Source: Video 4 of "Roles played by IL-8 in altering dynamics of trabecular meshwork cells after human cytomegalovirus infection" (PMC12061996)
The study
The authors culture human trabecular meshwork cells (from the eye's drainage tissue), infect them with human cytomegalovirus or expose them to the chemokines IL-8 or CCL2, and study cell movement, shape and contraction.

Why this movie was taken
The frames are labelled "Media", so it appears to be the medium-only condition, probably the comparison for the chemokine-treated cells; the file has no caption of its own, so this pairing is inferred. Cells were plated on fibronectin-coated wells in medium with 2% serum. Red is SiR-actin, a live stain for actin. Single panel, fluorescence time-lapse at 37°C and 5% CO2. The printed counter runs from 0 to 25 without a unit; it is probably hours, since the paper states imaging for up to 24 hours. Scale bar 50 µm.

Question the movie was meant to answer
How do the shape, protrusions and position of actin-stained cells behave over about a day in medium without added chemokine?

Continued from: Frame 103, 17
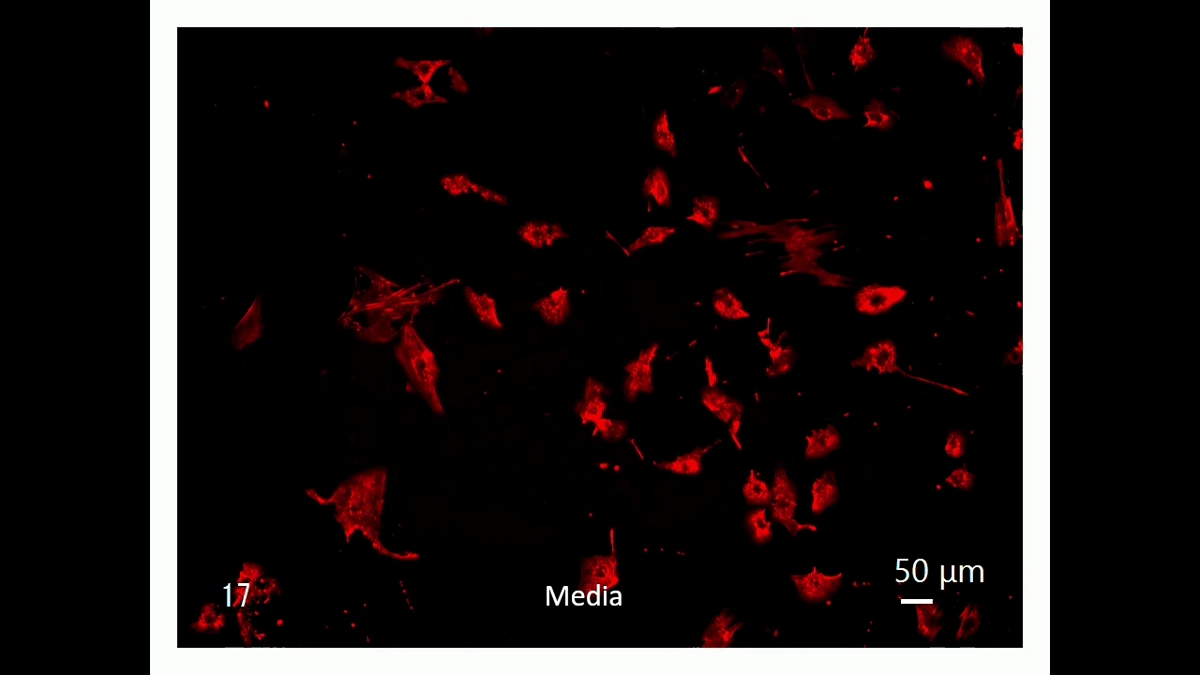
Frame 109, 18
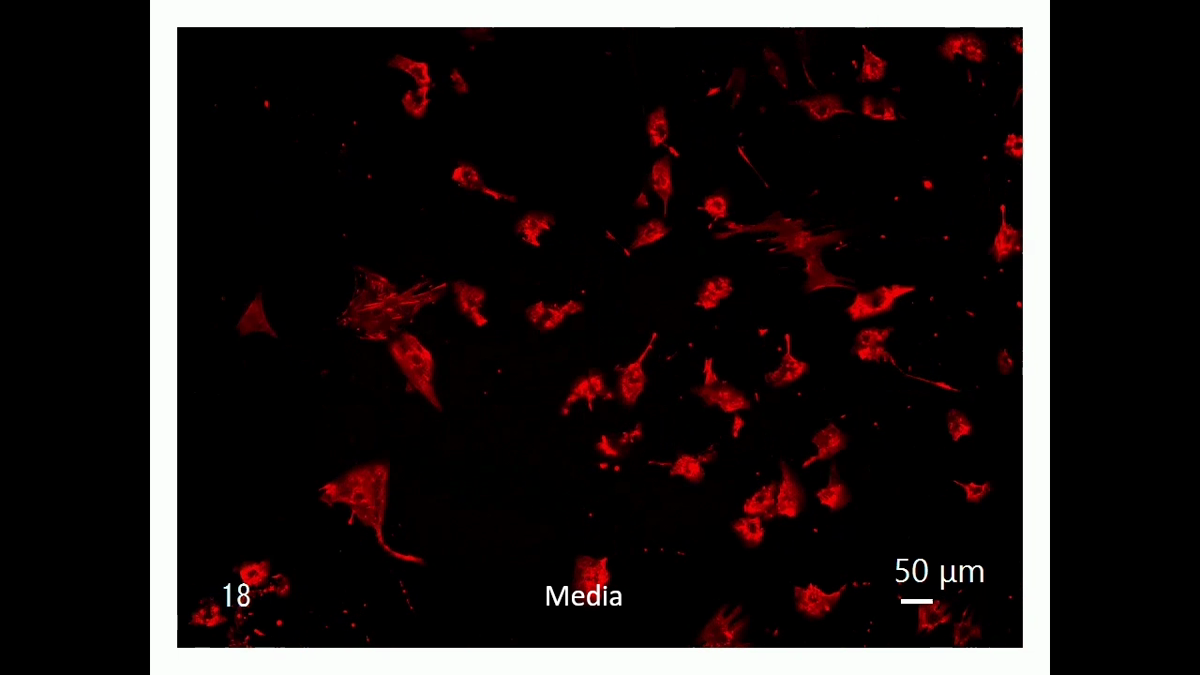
Tail retraction and cell separation dominate this interval, and one open case resolves. The two-lobed patch left of the beaded cell is now two ragged cells about 100 µm apart, one moving up beside a spindle and one staying low; division of the cell that rounded at clock 16 is therefore more likely than respreading of one cell. No new rounding is clear.

The cell behind the "Media" label pulls in its roughly 50 µm upright process, and the striped spindle at the right edge shortens from about 130 to 90 µm, keeping one process. Myosin II tension overcoming distal adhesions probably drives both. The long cell also withdraws several finger-like extensions on one side while spreading a concave-edged sheet on the other, so loss and renewal of adhesion can coexist in one cell.

The small probable sisters at the right roughly double their spacing, to about 105 µm. By contrast, the upper-left pair draws into a joined arc, so separation after probable division is not steadily progressive. The beaded cell shortens again but keeps processes on both sides, supporting repeated contraction and spreading rather than steady degeneration. The far-left spindle opens into a triangle. Headings remain individual.

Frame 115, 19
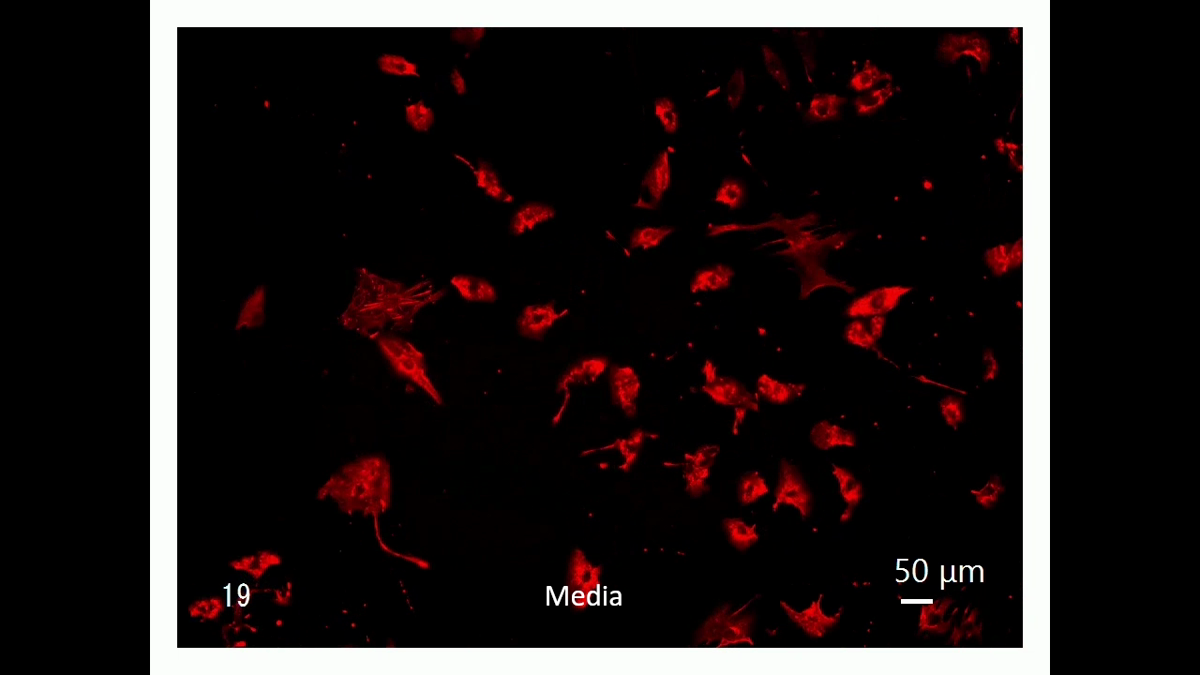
The upper-left pair completes its separation: the joined arc becomes two compact cells about 80–90 µm apart. Clock 18's drawing together was therefore a pause, and division remains the best reading. No new cell is clearly rounding up.

Elsewhere, tails are drawn in and bodies advance. Just below that pair, a cell shifts about 35 µm into the process it had extended and now trails a thin tail behind, so that process was probably its leading protrusion. By contrast, two central cells lose their upward processes as their bodies settle the opposite way, as expected for rear retraction under myosin II tension. One now meets a neighbour; the lower-right cluster of three separates.

The probable daughters left of the beaded cell diverge in shape as well as place. The lower one pulls into a star with long thin processes, while the upper one bends into a curved cell trailing a tail, so sisters can adopt different shapes within two to three clock units of dividing. The far-left triangle narrows again. Both protrusion and contraction continue without added chemokine, still without a shared heading.

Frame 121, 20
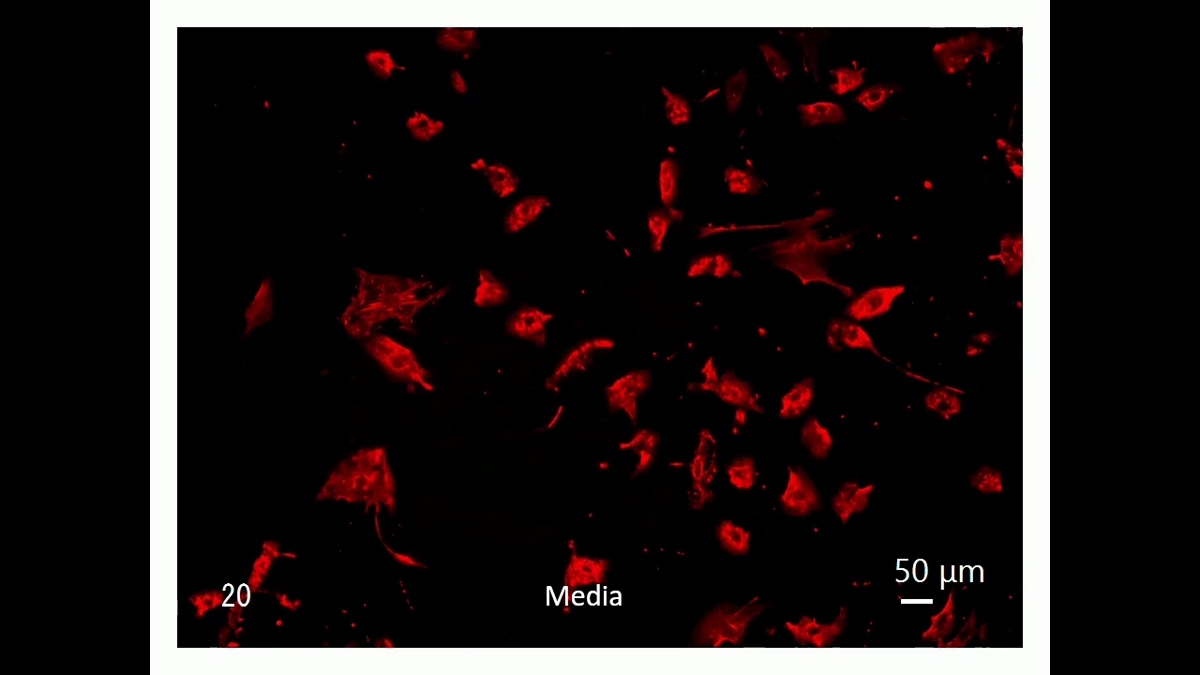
Rear release again dominates, and the cells now show it in two forms. In the central curved cell, the tail snaps: its body draws out into a crescent while the tail's end stays behind on the fibronectin as a strand about 40 µm long. The neighbouring many-armed cell also leaves the end of its downward process detached. By contrast, the star-shaped cell below them loses its long process without leaving a comparable strand, and the cell below the upper-left pair draws its tail in to a short knob. The outcome probably depends on whether the distal adhesions or the stretched neck fails first under myosin II tension.

The upper-left sisters continue apart, to about 120 µm, and the upper-right pair separates. Contacts also form: the long cell, having lost both original arms, stretches a new one thinner and longer and extends a corner to its spindle neighbour, whose former partner crawls away trailing a thin tail. A small cell reaches the strand left by the long cell's old arm, and only a bead remains free at its edge; the strand may be covered, pulled in or fragmenting. No new rounding is clear, and headings remain individual.

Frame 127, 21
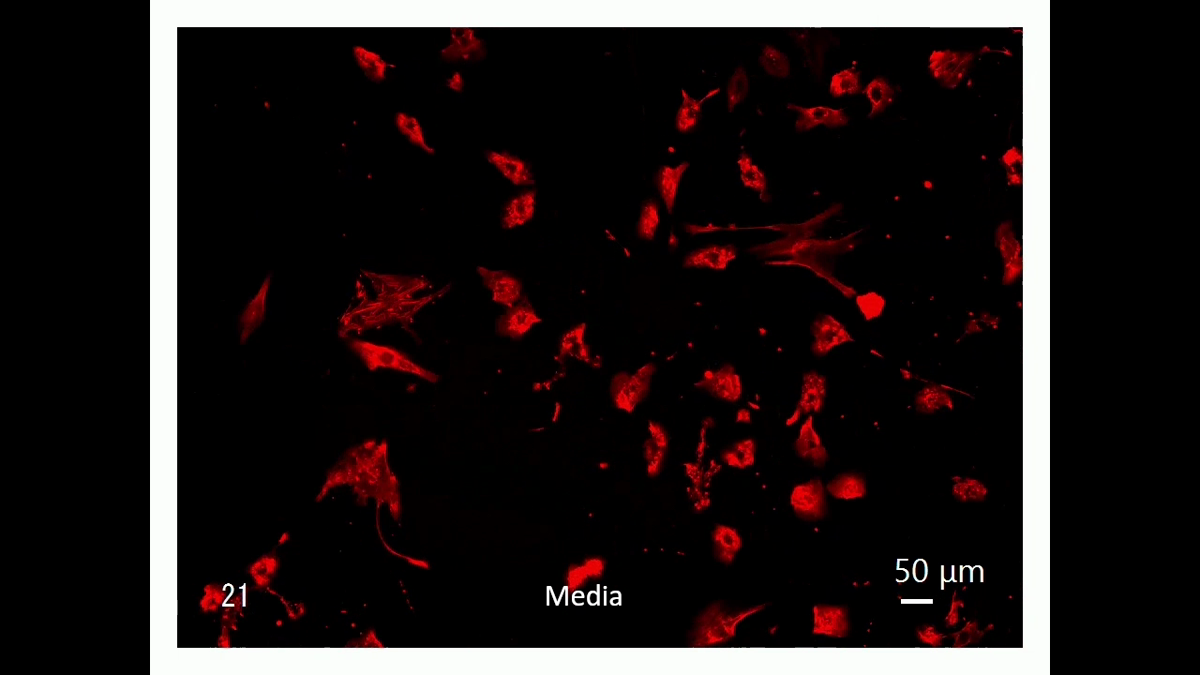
Rounding returns after two quiet intervals, and at least one more division is probably under way. The spindle touching the long cell's corner condenses into a small, intensely SiR-actin-bright body, as expected when RhoA-driven cortical contraction accompanies mitotic entry, though its fate is open. The cell behind the "Media" label is now a compact, bright two-lobed body, which fits late cytokinesis. Two lower-right neighbours also become rounder, but less bright, so they may only be shortening.

Rear release continues. The former partner of the rounded spindle moves about 30 µm away from its roughly 150 µm tail, which breaks and leaves strands on the fibronectin. The crescent gathers into an angular body ahead of beaded remnants, while the many-armed cell loses most of its arms. The beaded-rim cell below it narrows into ragged, punctate branches, from retraction or degeneration.

The long cell withdraws its concave sheet into narrower bands, still held at the corners. Two left-of-centre pairs come together, so contacts remain transient.

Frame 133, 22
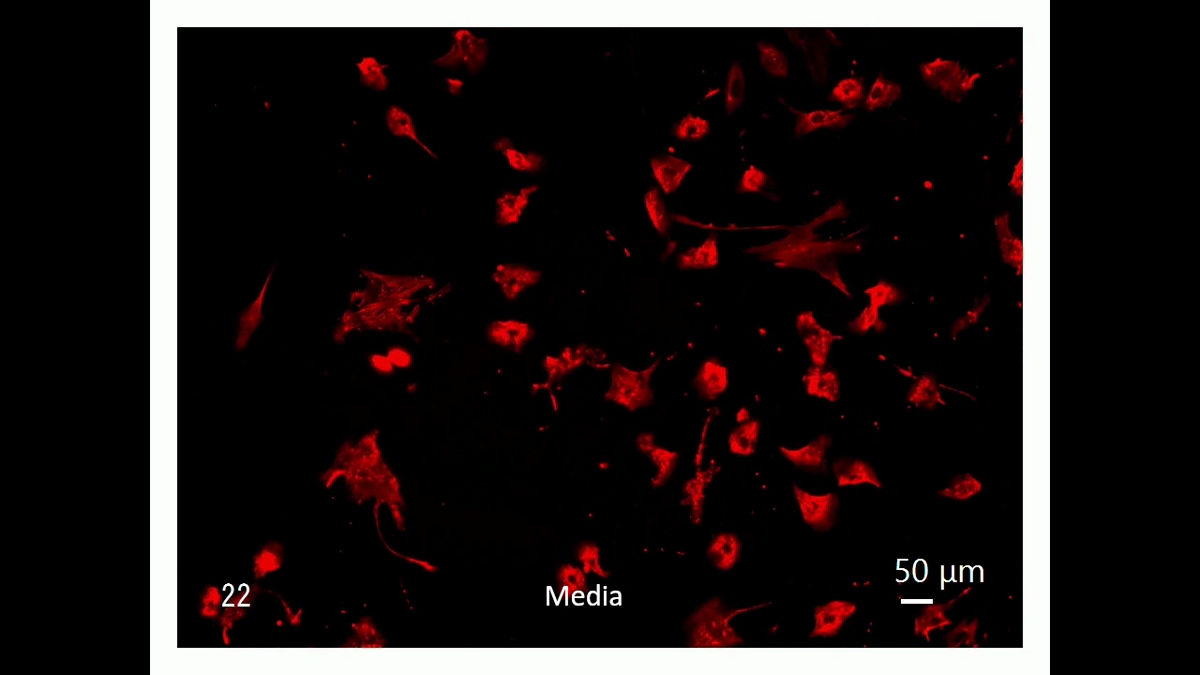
Division now accounts for much of the change. The cell behind the "Media" label has become two separate, ragged cells, supporting the late-cytokinesis reading. The spindle below the large fibrous cell goes from spread to two smooth, intensely SiR-actin-bright lobes, so rounding and cleavage probably both fit within one clock unit. The rounded cell by the long cell is now an elongated, two-part body, either emerging daughters or one cell respreading. By contrast, the two lower-right neighbours spread into pointed, curved-edged cells without doubling, so they had only shortened.

Contacts are released too. A cell near the top, which had reached an old free strand at clock 21, lets go and draws into a compact body; the strand stays exactly where it has lain for more than ten clock units, so it is not this cell's tail. The many-armed cell becomes compact. The long cell pulls back the corner process that had reached the rounded cell, but keeps one thin arm. The beaded-rim cell gathers its branches into a narrow column with a longer process, making simple degeneration less likely. Both left-of-centre pairs separate again, the lower from about 60 to 85 µm.

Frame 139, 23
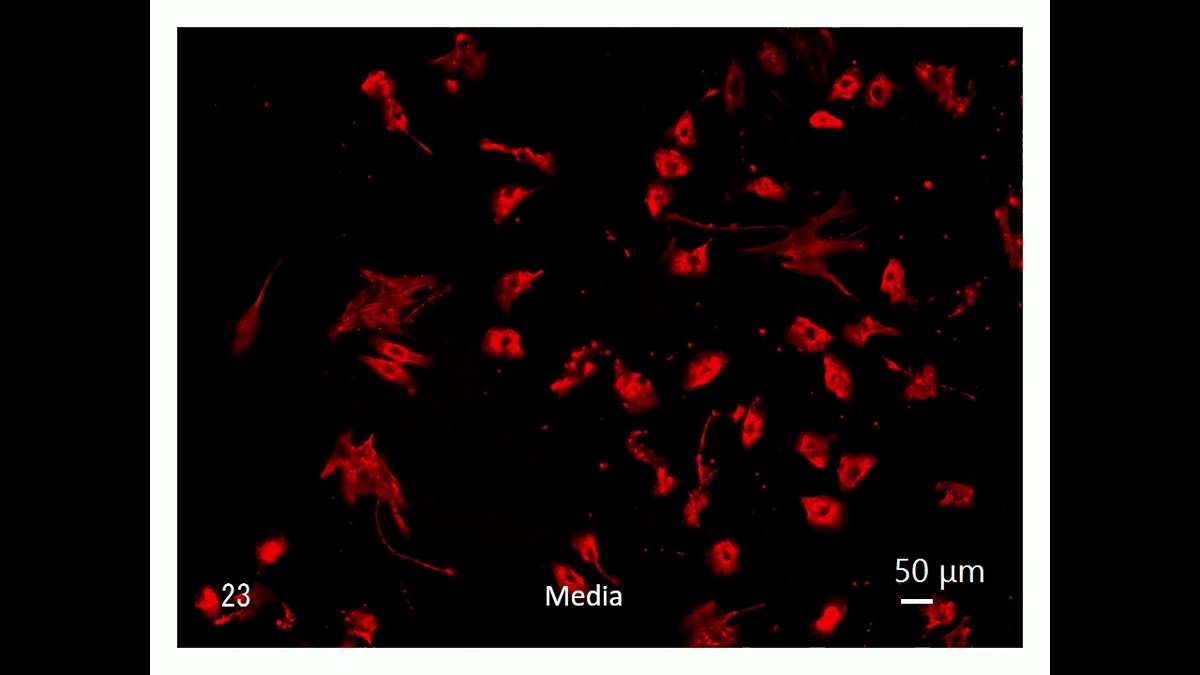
Division again explains much of the change, and two open cases resolve. The two smooth lobes below the large fibrous cell have flattened into parallel spindles with visible nuclear shadows, so daughters can rebuild adhesions and polarise within one clock unit. The two-part body beside the long cell is now two cells about 85 µm apart, favouring division over the respreading I considered. Two other cells, one above the long cell and one at the lower right, shrink from spread shapes into compact, SiR-actin-bright bodies; this may be mitotic rounding, but their fates are open.

Elsewhere, tension reshapes adhesions cell by cell. The long cell narrows into a star with inward-curved edges, still holding its thin arm. A central cell shifts its body down and leaves a beaded tail, probably failing retraction fibres. The cell near the top stretches to about 115 µm, while the large lower-left cell's thin process reaches about 30 µm farther. Two upper-left cells meet, yet headings remain individual.

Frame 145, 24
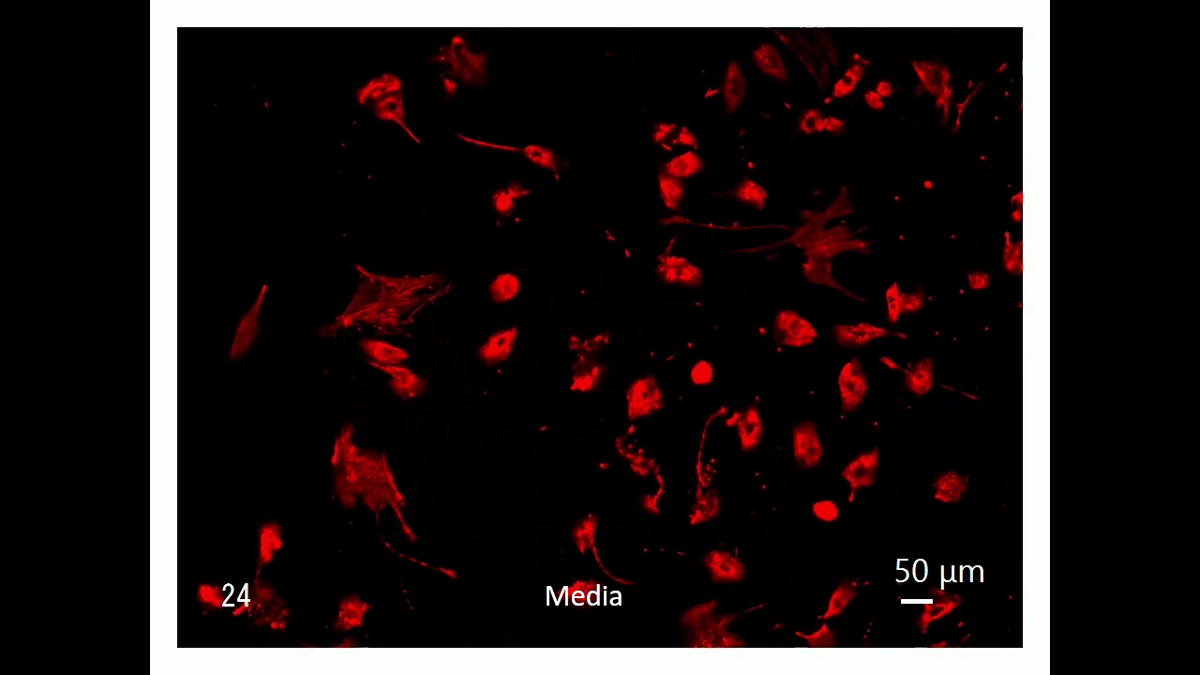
Division continues, and both cells left open at clock 23 resolve: the compact cell above the long cell and the one at the lower right have each become two, so their rounding was probably mitotic. A nearby upper-right cell goes from spread to two small touching lobes within the interval. Followed back, it and the cell above the long cell are most likely the two daughters of the star-shaped cell that divided between clocks 10 and 11, so both sisters probably complete a second division about 13 clock units later, almost together. Three more cells, one central, one left of centre and one at the lower right, lose their spread shape and become smooth, SiR-actin-bright bodies about 40 µm across. Cortical contraction with adhesion release fits, but their fates are open.

Tension keeps testing old attachments. The large lower-left cell's thin process becomes faint and beaded near the body while its tip stays put, so its neck is probably failing. The far-left spindle draws in its tail by about 40–50 µm. By contrast, the stretched cell right of the upper-left pair gathers into an oval body while its thin process lengthens. The long cell keeps its arm. Headings remain individual.

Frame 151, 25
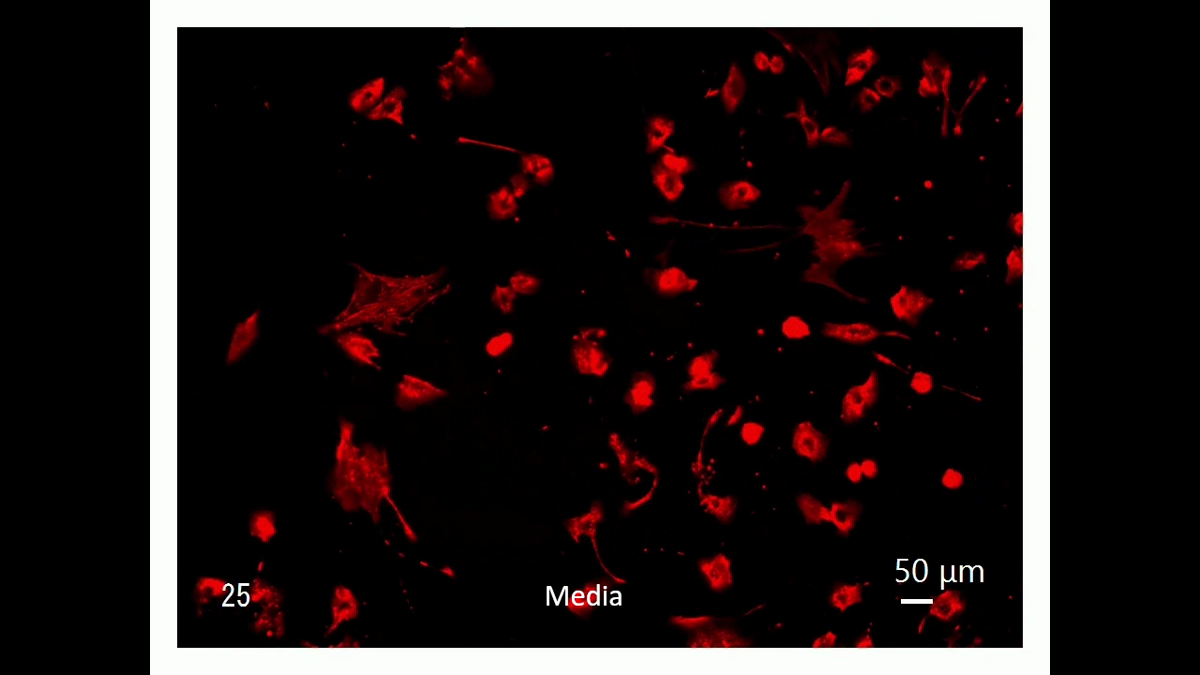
Division accelerates at the close of the day, and the three cells left open at clock 24 probably resolve as mitoses. The left-of-centre and lower-right ones are each now two cells, while the central one has become a broader, two-part body that is less certain. A lower-right cell and one near the top each go from spread to a touching pair within the interval. At least five others, mostly right of centre, contract into smooth, SiR-actin-bright bodies. Mitotic entry fits the earlier sequences, but accumulated light or probe stress could also round cells.

Daughters disperse as before: the sisters below the large fibrous cell go from about 50 to 110 µm apart. The large lower-left cell's thin process has broken, leaving its tip on the fibronectin and confirming neck failure. The far-left spindle shortens again, while the long cell keeps its arm. Basal medium thus supports individual crawling, repeated contraction and probable proliferation, without a shared heading.

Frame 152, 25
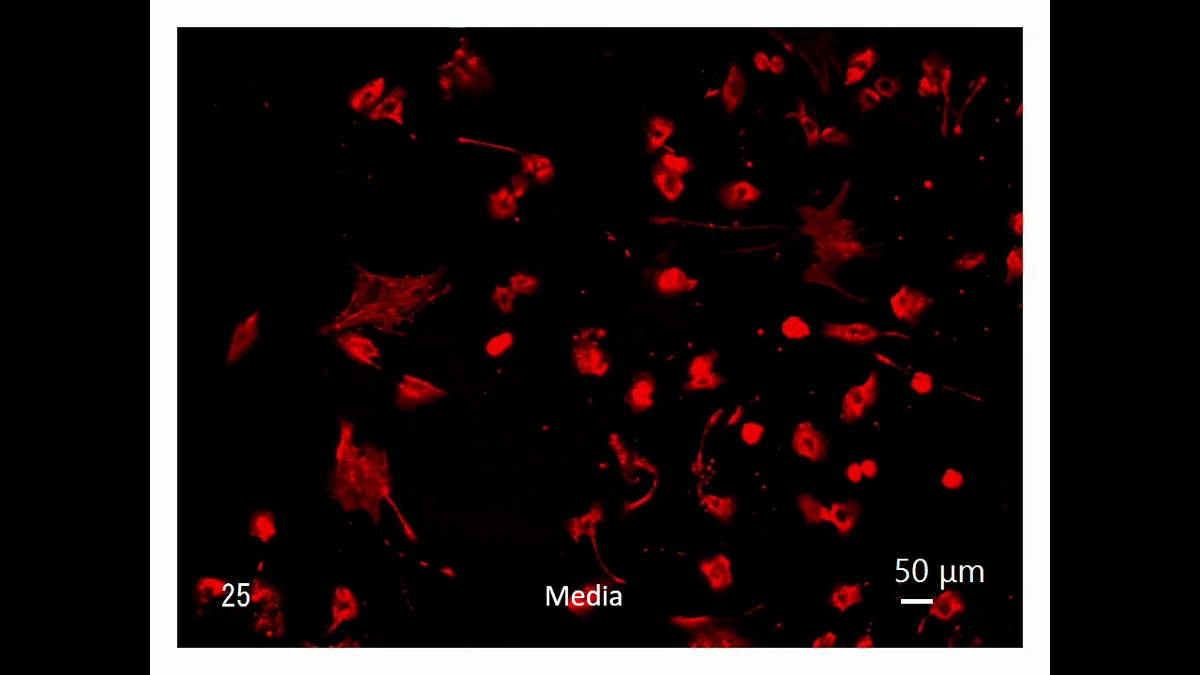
The cells show no change: every cell, strand and punctum keeps its position, shape and SiR-actin signal, and the clock still reads 25. Cells that had been crawling and dividing would not all halt at once, so this is almost certainly a repeat of the final image, not a pause in motility or actin turnover.

The open questions therefore stay open. The five or so smooth, SiR-actin-bright rounded cells may be entering mitosis, as most earlier ones probably were, but none is seen to divide, respread or die. The two touching pairs have not yet separated, and the central two-part body is still unresolved. The late rise in rounding thus remains compatible with proliferation or with accumulated light or probe stress; a DNA or death marker would be needed to decide.

